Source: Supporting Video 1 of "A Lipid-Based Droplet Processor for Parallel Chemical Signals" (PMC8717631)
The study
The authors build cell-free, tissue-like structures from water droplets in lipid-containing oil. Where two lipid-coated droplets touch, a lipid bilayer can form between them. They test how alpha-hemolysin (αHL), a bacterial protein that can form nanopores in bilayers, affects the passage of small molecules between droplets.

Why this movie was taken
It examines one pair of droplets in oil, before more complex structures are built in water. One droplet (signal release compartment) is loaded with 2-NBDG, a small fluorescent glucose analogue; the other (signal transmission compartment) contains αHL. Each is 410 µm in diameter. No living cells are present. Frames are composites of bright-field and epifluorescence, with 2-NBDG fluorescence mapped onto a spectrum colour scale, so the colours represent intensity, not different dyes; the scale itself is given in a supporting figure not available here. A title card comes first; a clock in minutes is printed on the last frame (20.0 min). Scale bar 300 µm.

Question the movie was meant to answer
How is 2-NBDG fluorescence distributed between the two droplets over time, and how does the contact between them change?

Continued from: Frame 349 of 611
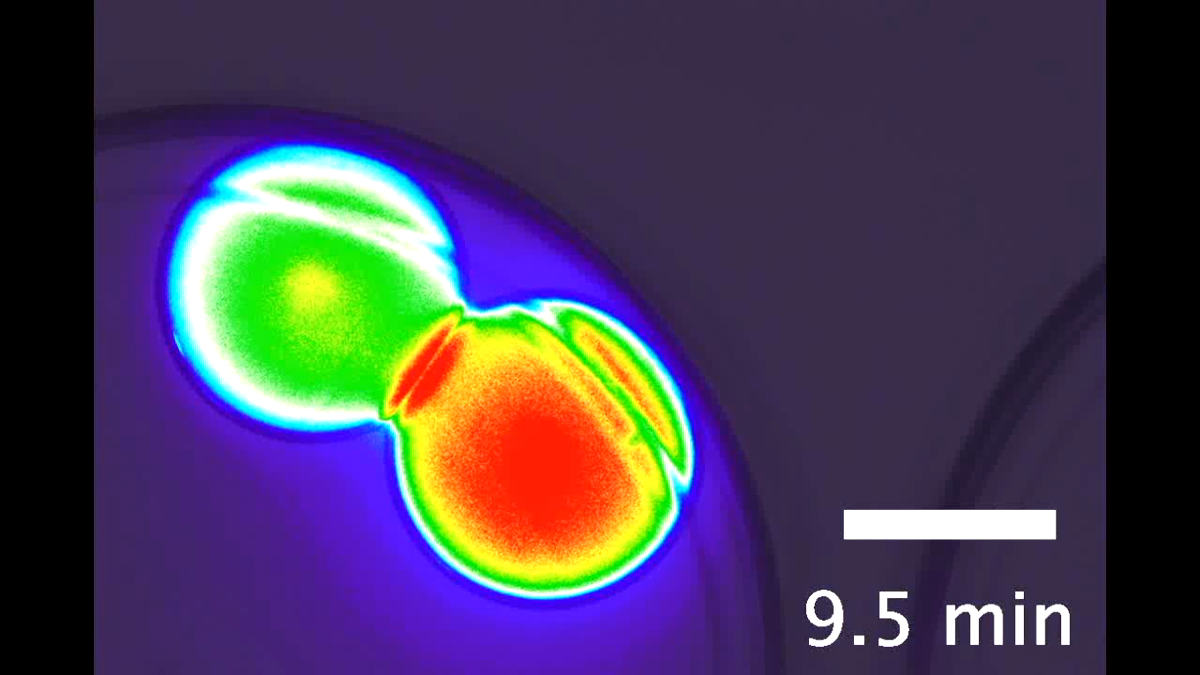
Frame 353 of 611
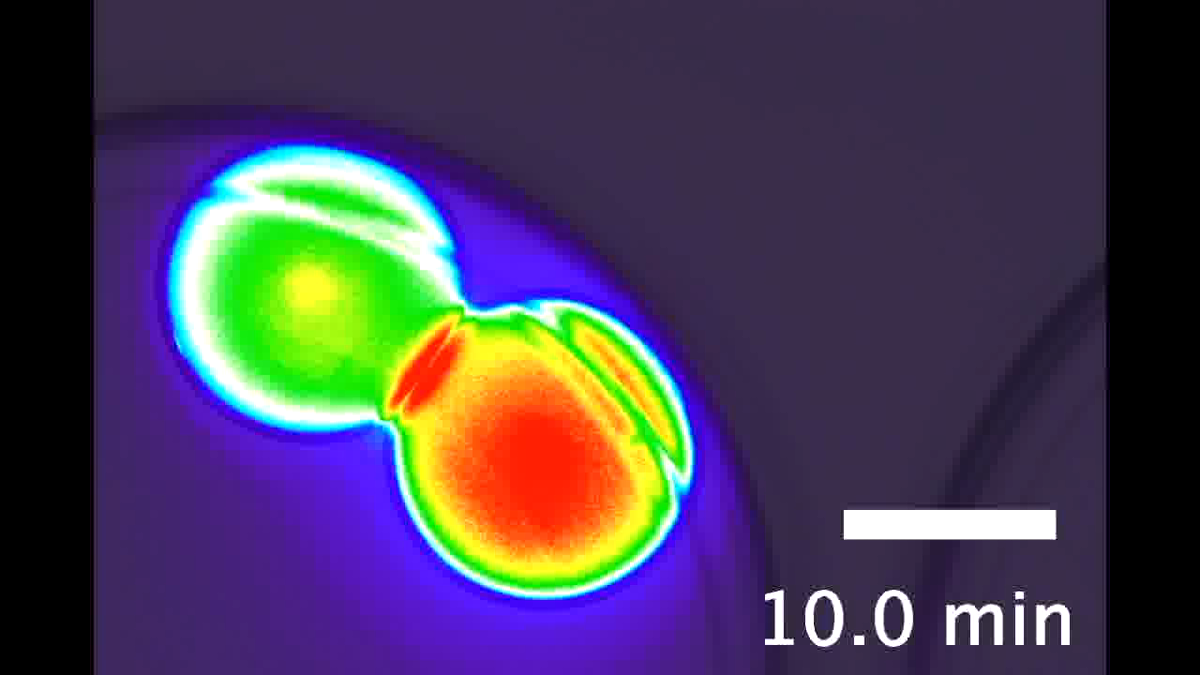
2-NBDG is still passing from the release droplet to the αHL droplet, in a small step much like the last one. The αHL droplet's bright central zone grows a little, and fluorescence also rises slightly between its centre and the contact, while the release droplet's most intense core contracts. The droplets hold their position and size, and any lengthening of the contact is too small to see in this step, so drift does not explain the gain. The frame is smoother through compression, so only these broad shifts count.

By 10 minutes, dye has had several times longer than it probably needs to spread across a single droplet, yet a clear step remains between the two. The step alone does not show that the membrane is the brake, because dye must also funnel through a contact only about half a droplet wide, which slows exchange even where nothing blocks it. Droplets of equal volume should settle near half the starting concentration, so at fixed permeability the flow should slow as they converge; this half-minute is too short to judge that.

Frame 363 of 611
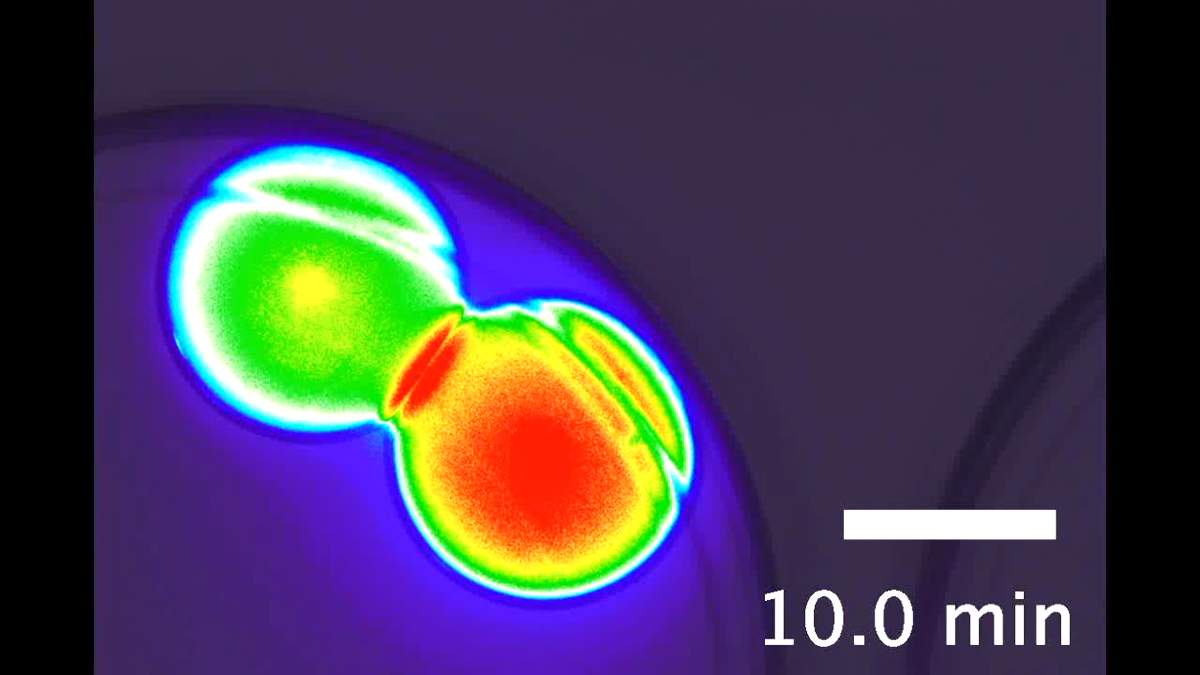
The droplet pair has not advanced: the clock stays at 10.0 min, so this is the same moment of 2-NBDG transfer held on screen, and it gives no evidence that passage through the contact has paused. The finer grain appearing in both droplets is video compression clearing, not dye redistributing.

The sharper view does support the state described before. Within the αHL droplet, fluorescence grades smoothly and remains skewed from the centre toward the contact, as expected if dye still enters there and spreads inward. The release droplet remains clearly brighter, so a concentration difference probably still drives flow. Its most intense core fades gradually into its surroundings rather than ending at an edge, and is dimmer toward the contact than away from it, as a droplet losing dye on that side should be. The contact and both outlines are unchanged, with no sign of fusion.

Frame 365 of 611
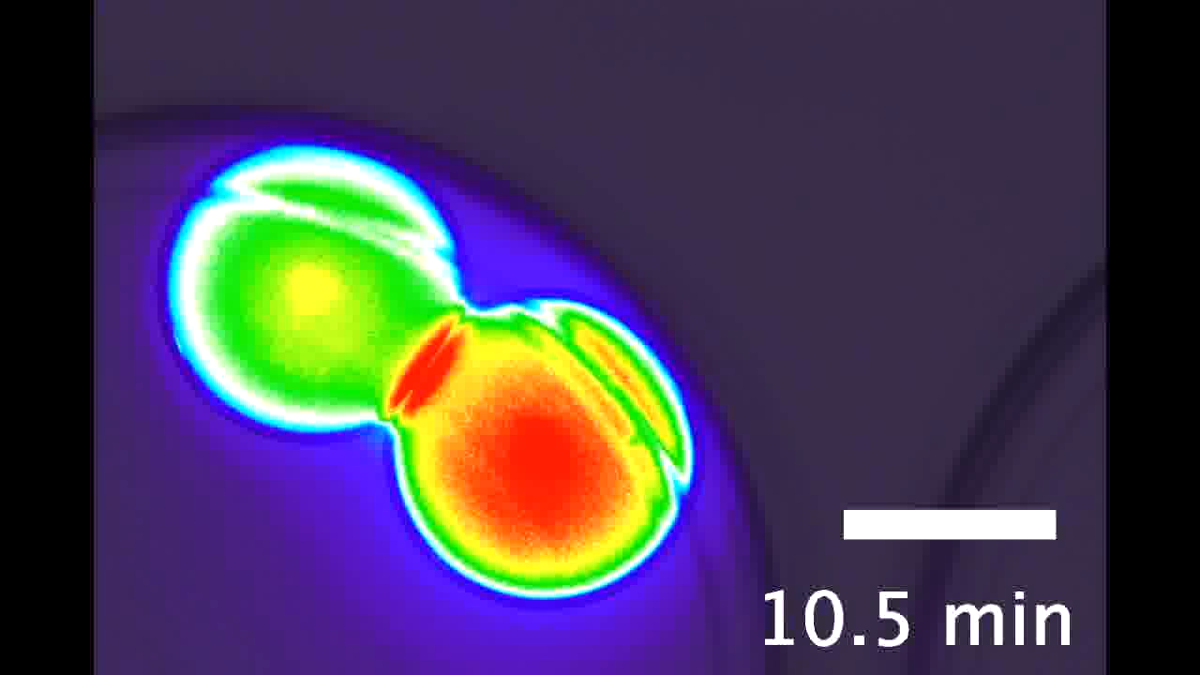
2-NBDG is still draining down its gradient into the αHL droplet. Over this half minute, that droplet's bright centre enlarges slightly and the zone between it and the contact also gains signal. The release droplet's most intense region contracts, and the reflected or refracted band along its outer side dims with it, a hint that the loss extends beyond one patch. The gain on one side is about as large on the intensity scale as the loss on the other, so transfer rather than bleaching probably explains most of the change.

The contact and both outlines show no change large enough to see in one step. The contact is clearly narrower than either droplet, and dye must converge on it and fan out beyond. That funnelling probably maintains the shallow gradients inside both droplets and accounts for part of the difference between them; how much the membrane adds cannot be read from the intensity step alone. The release droplet remains brighter, so the pair has not equilibrated, and αHL pores cannot yet be separated from leakage.

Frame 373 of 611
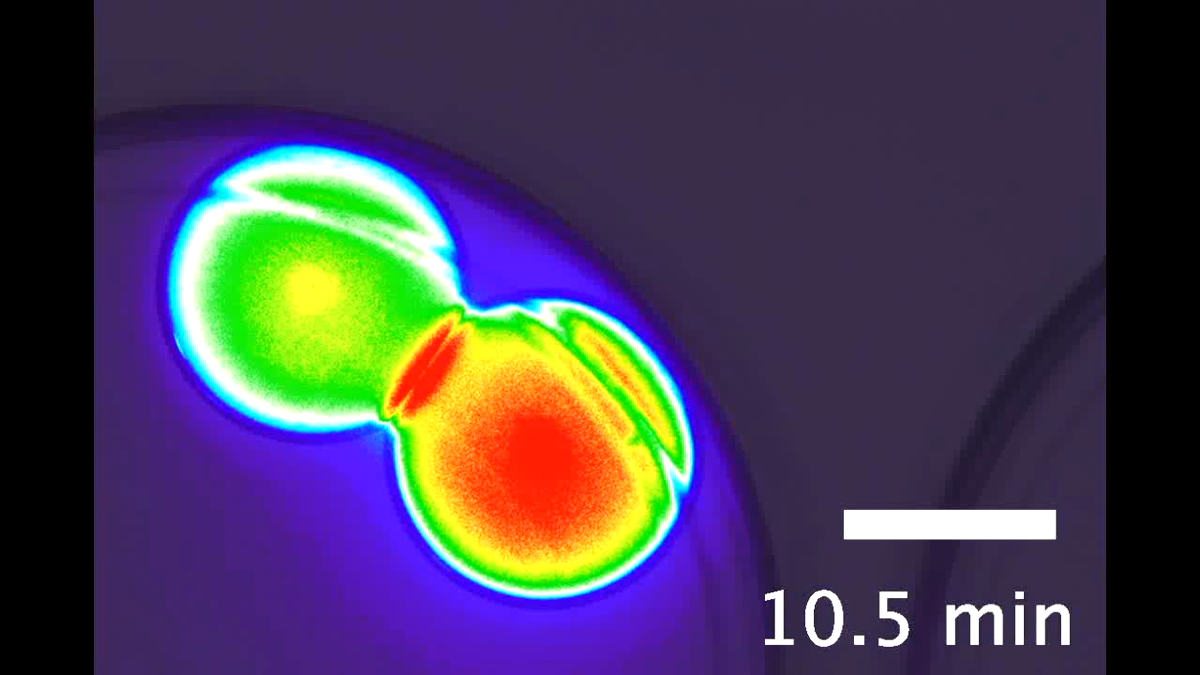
The droplet pair has not advanced: the clock still reads 10.5 min, so this is the same moment of 2-NBDG transfer held on screen, and the steady intensities do not mean that flow through the contact has stopped. The finer grain in both droplets is compression clearing.

The clearer view confirms that the release droplet still holds more dye and that the αHL droplet's fluorescence falls off smoothly from its centre, with a broad shoulder on the side nearer the release droplet. That fits continuing entry and inward diffusion, although stray light from the brighter neighbour could contribute. The bright strip at the contact is one of two matching lobes that face each other across a fine line. The line probably marks the plane where the droplets meet, and the lobes are probably light bent at their curved facing edges; the bilayer itself is far too thin to be seen.

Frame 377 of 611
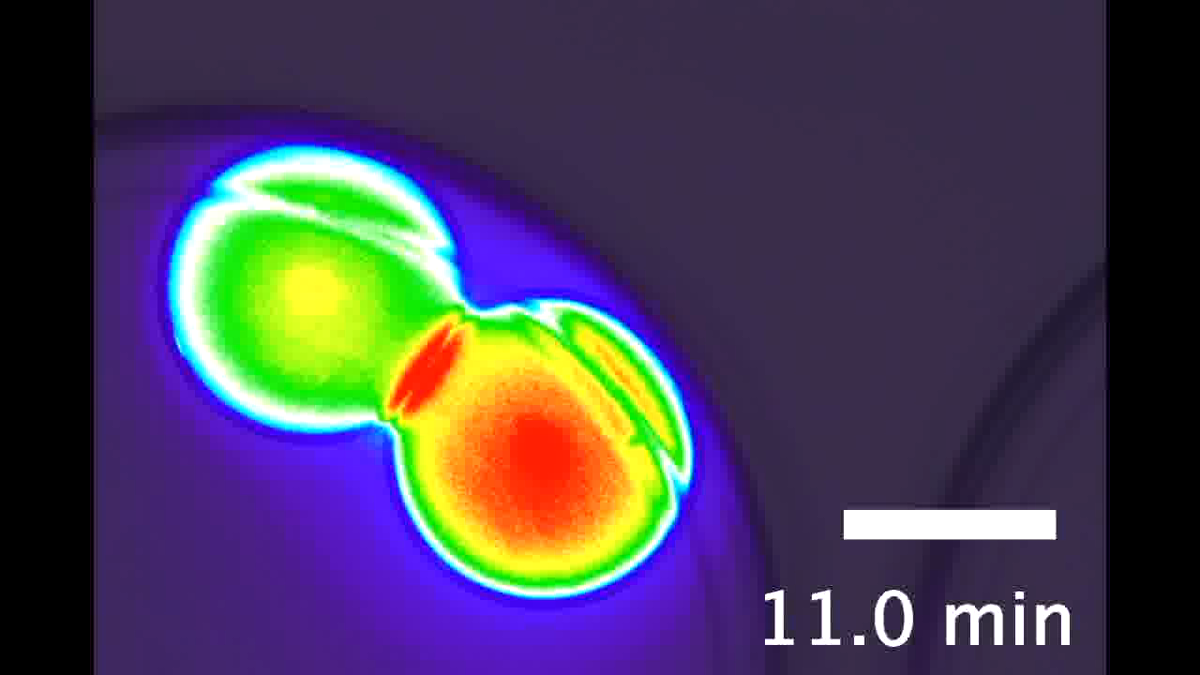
Net 2-NBDG transfer continues from 10.5 to 11.0 min. The αHL droplet's brighter centre spreads outward, and a faint extension of it reaches further toward the contact. The release droplet's most intense zone contracts, and signal also falls in the band along its outer side. Compression has smoothed this frame again and could exaggerate the fine changes, but the opposite trends in the two droplets continue the earlier pattern. Bleaching may still contribute to the loss.

Passive αHL pores would let dye cross both ways, so what accumulates is the difference between forward and return flow. As the αHL droplet fills, return flow should grow and net transfer should slow even if no pore closes. The release droplet is still clearly brighter, so net flow should keep its direction. The outlines stay separate, giving no sign of fusion, and any growth of the contact is too small to see in one step; leakage remains an alternative to pores.

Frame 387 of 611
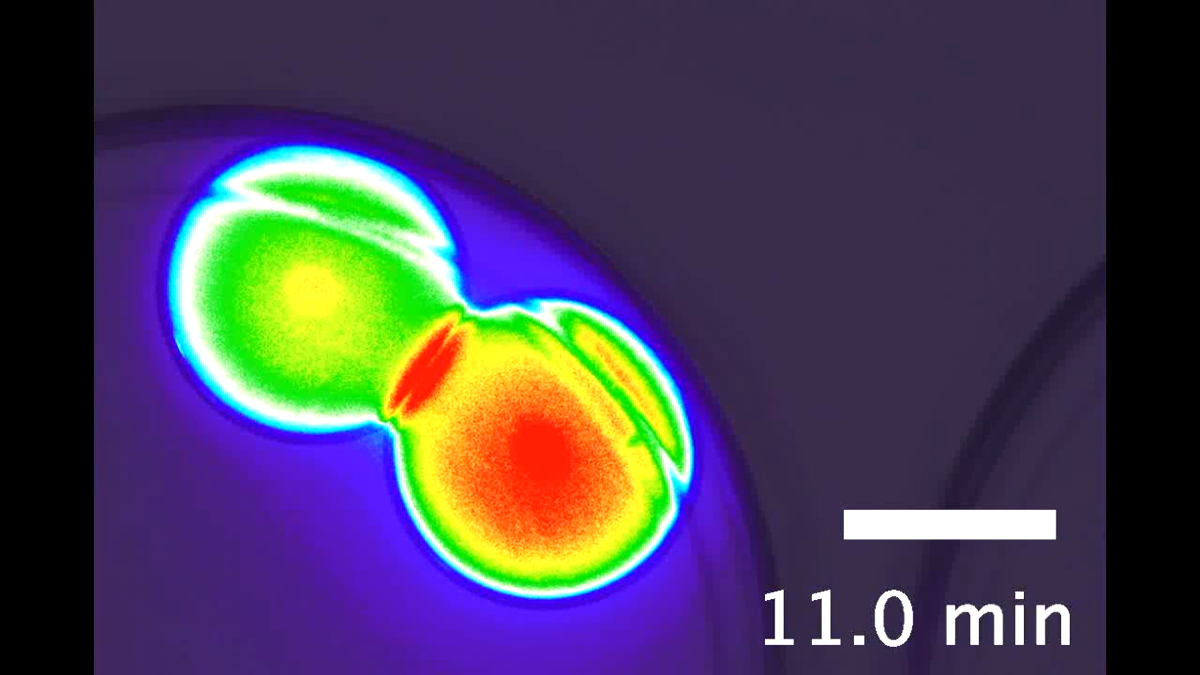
The droplet pair has not advanced: the clock still reads 11.0 min, so this is the same moment of 2-NBDG transfer, and the steady intensities do not mean that the pores have closed or the droplets have equilibrated. Only compression clears.

The sharper view helps separate concentration from droplet shape. Dye entering at the contact should be most concentrated there, yet the αHL droplet is brightest at its centre and dimmer right beside the interface. That central peak therefore probably reflects the greater depth of water there, and only the lopsided shoulder below it, partly toward the contact, hints at a remaining gradient. The faint extension I described on reaching 11.0 min is diffuse here and is weak evidence for an advancing front of dye.

The release droplet still holds clearly more dye, and the contact and both outlines are unchanged, so a driving difference remains across an unfused interface.

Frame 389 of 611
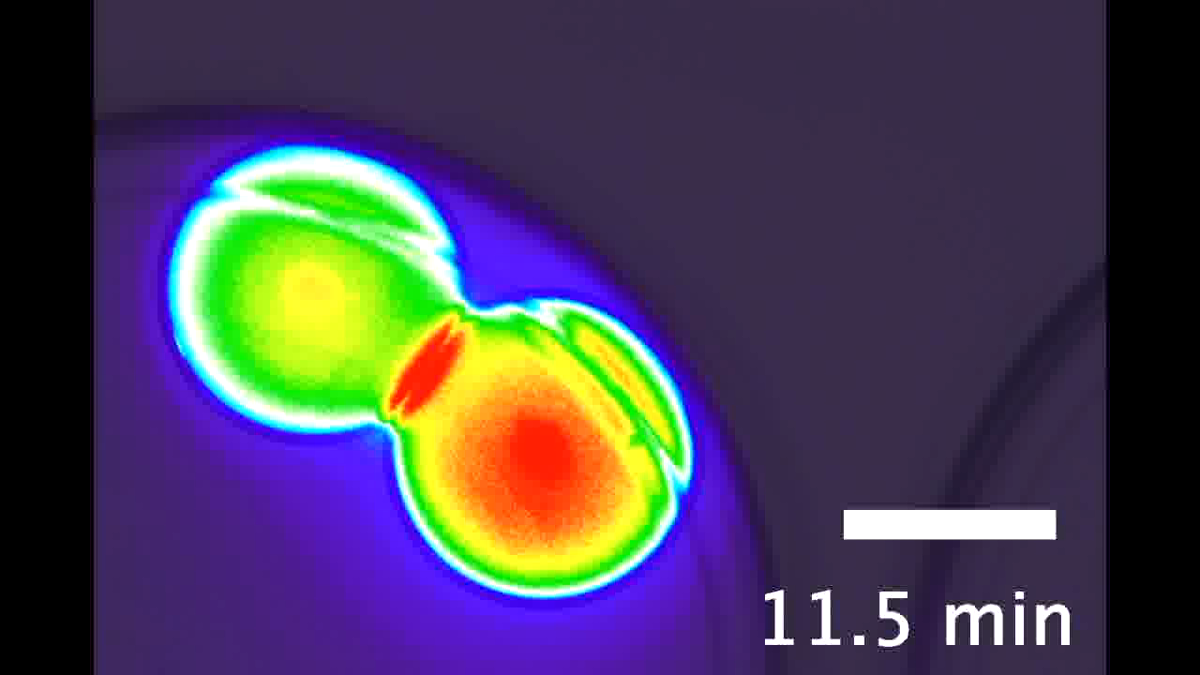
Net 2-NBDG transfer continues at a modest pace from 11.0 to 11.5 min. The αHL droplet's bright central region widens and extends toward the contact, while the release droplet's intense zone contracts slightly and the band along its outer side dims. Compression has smoothed this frame, so the size of the loss is less certain, and bleaching could add to it.

The pace of approach says something about the barrier. If 2-NBDG diffuses about as fast as a sugar of its size, an open hole as wide as the visible contact, a little under 200 µm, would halve the difference between equal droplets in roughly two to two and a half minutes. Over the last minute and a half the difference has been falling at a rate that would halve it in about three minutes, taking the intensity scale as even. The two are close, so the contact seems to pass dye nearly as freely as funnelling through water allows. That fits many αHL pores sharing the area, and it leaves only a modest extra resistance for the membrane. The estimate is rough, because neither the scale nor the true bilayer area is calibrated. The outlines stay unfused.

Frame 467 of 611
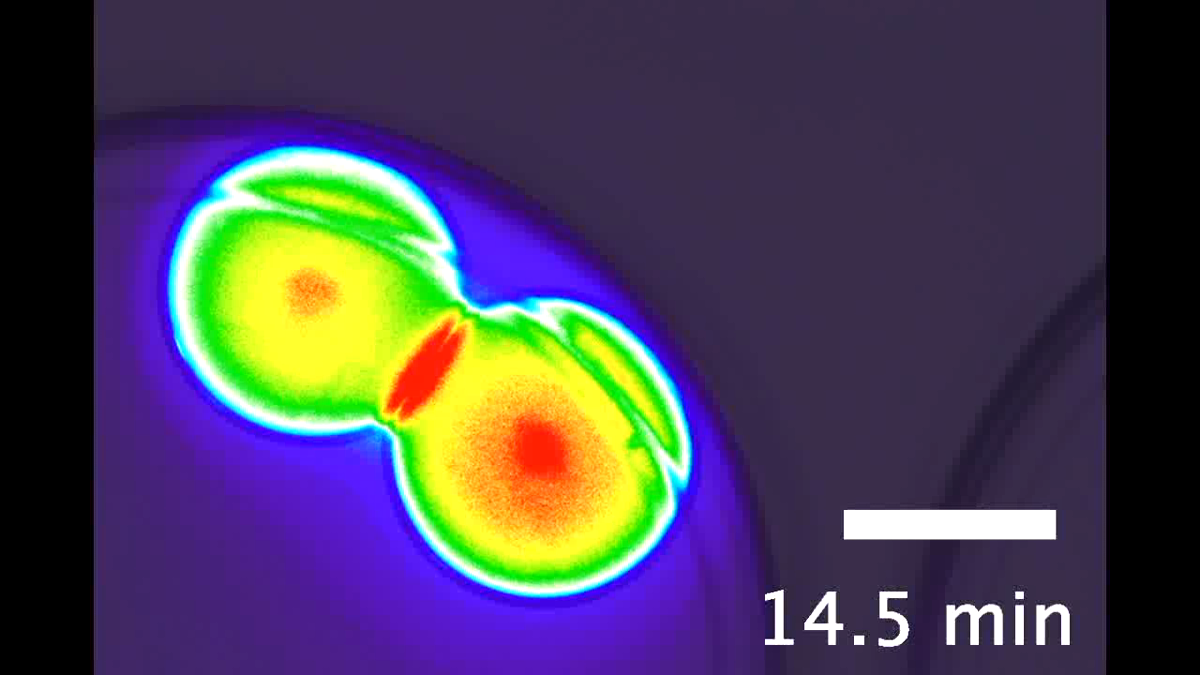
The two droplets keep converging as net 2-NBDG flow continues down its gradient from 11.5 to 14.5 min. The αHL droplet's centre reaches a higher intensity level by 12.5 min, and its bright region then broadens in small steps. Meanwhile the release droplet's most intense core and the zone around it shrink. On the intensity scale the gain and loss nearly balance, so the summed signal of the pair holds steady; redistribution explains this better than bleaching, which would lower the sum.

The refracted or reflected band along each droplet's outer side gives a second readout: it brightens in the αHL droplet and dims in the release droplet. Opposite changes there fit redistribution between the pair better than a shared change in illumination.

The contact lengthens by a few per cent and the centres draw a few micrometres closer, so adhesion is still slowly advancing, without fusion. The release droplet remains brighter, so balance has not been reached, but the difference roughly halves over these three minutes. A shrinking difference slows net transfer even through unchanged αHL pores. The scale is uncalibrated, so this is a relative pace rather than an absolute rate, and leakage remains possible.

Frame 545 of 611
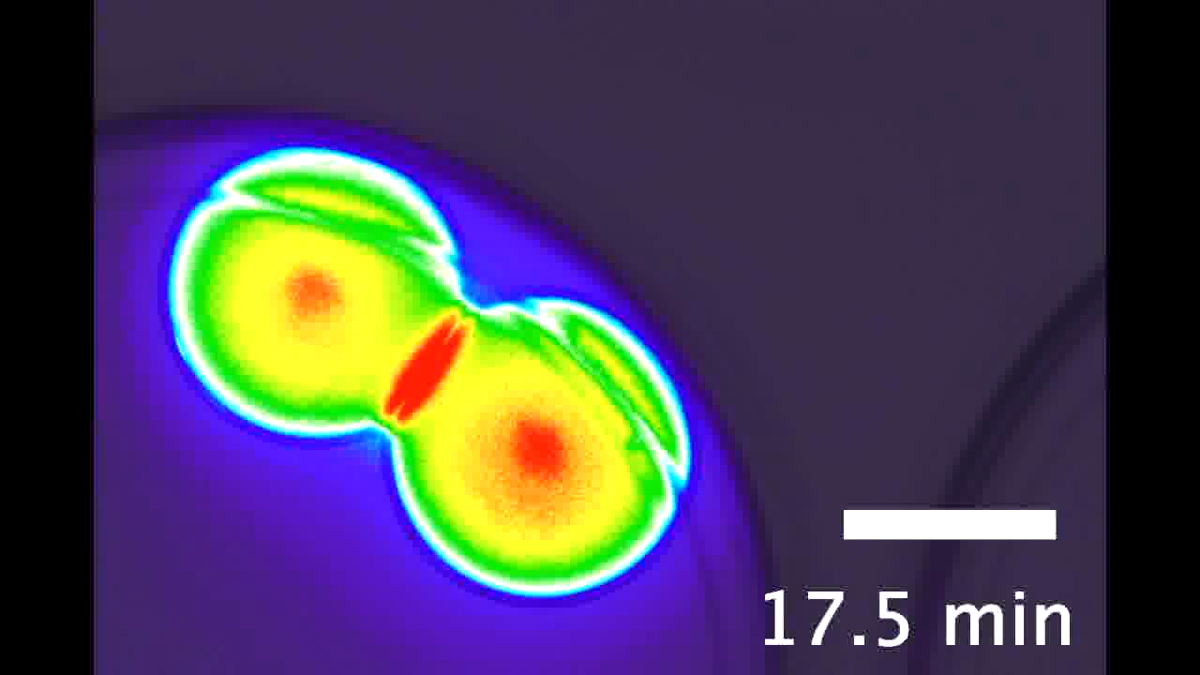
Net 2-NBDG transfer continues but is tapering as the two droplets approach balance. From 14.5 to 17.5 min the αHL droplet's bright centre grows slightly and gains a faint halo, already present in the sharp views by 16.5 min, while the intense zone of the release droplet shrinks a little. The changes are smaller than in the preceding three minutes, yet the difference between the droplets again roughly halves. A steady fractional fall is what simple exchange across a contact of nearly constant permeability predicts: return flow rises and the driving difference shrinks, with no need for αHL pores to close. The uncalibrated scale limits how precisely this holds, though the pair's summed signal falls only slightly, leaving little room for bleaching.

The contact lengthens only very slightly and the outlines stay separate, so there is no sign of fusion or shrinking bilayer to explain the slowing. The release droplet still holds slightly more dye.

The lopsidedness along the line joining the droplets fades in both of them as they converge, while the dimmer side facing the chamber wall persists. The first is therefore probably a real dye gradient running through the pair, and the second an optical effect of the wall. Both droplets are now nearly mixed.

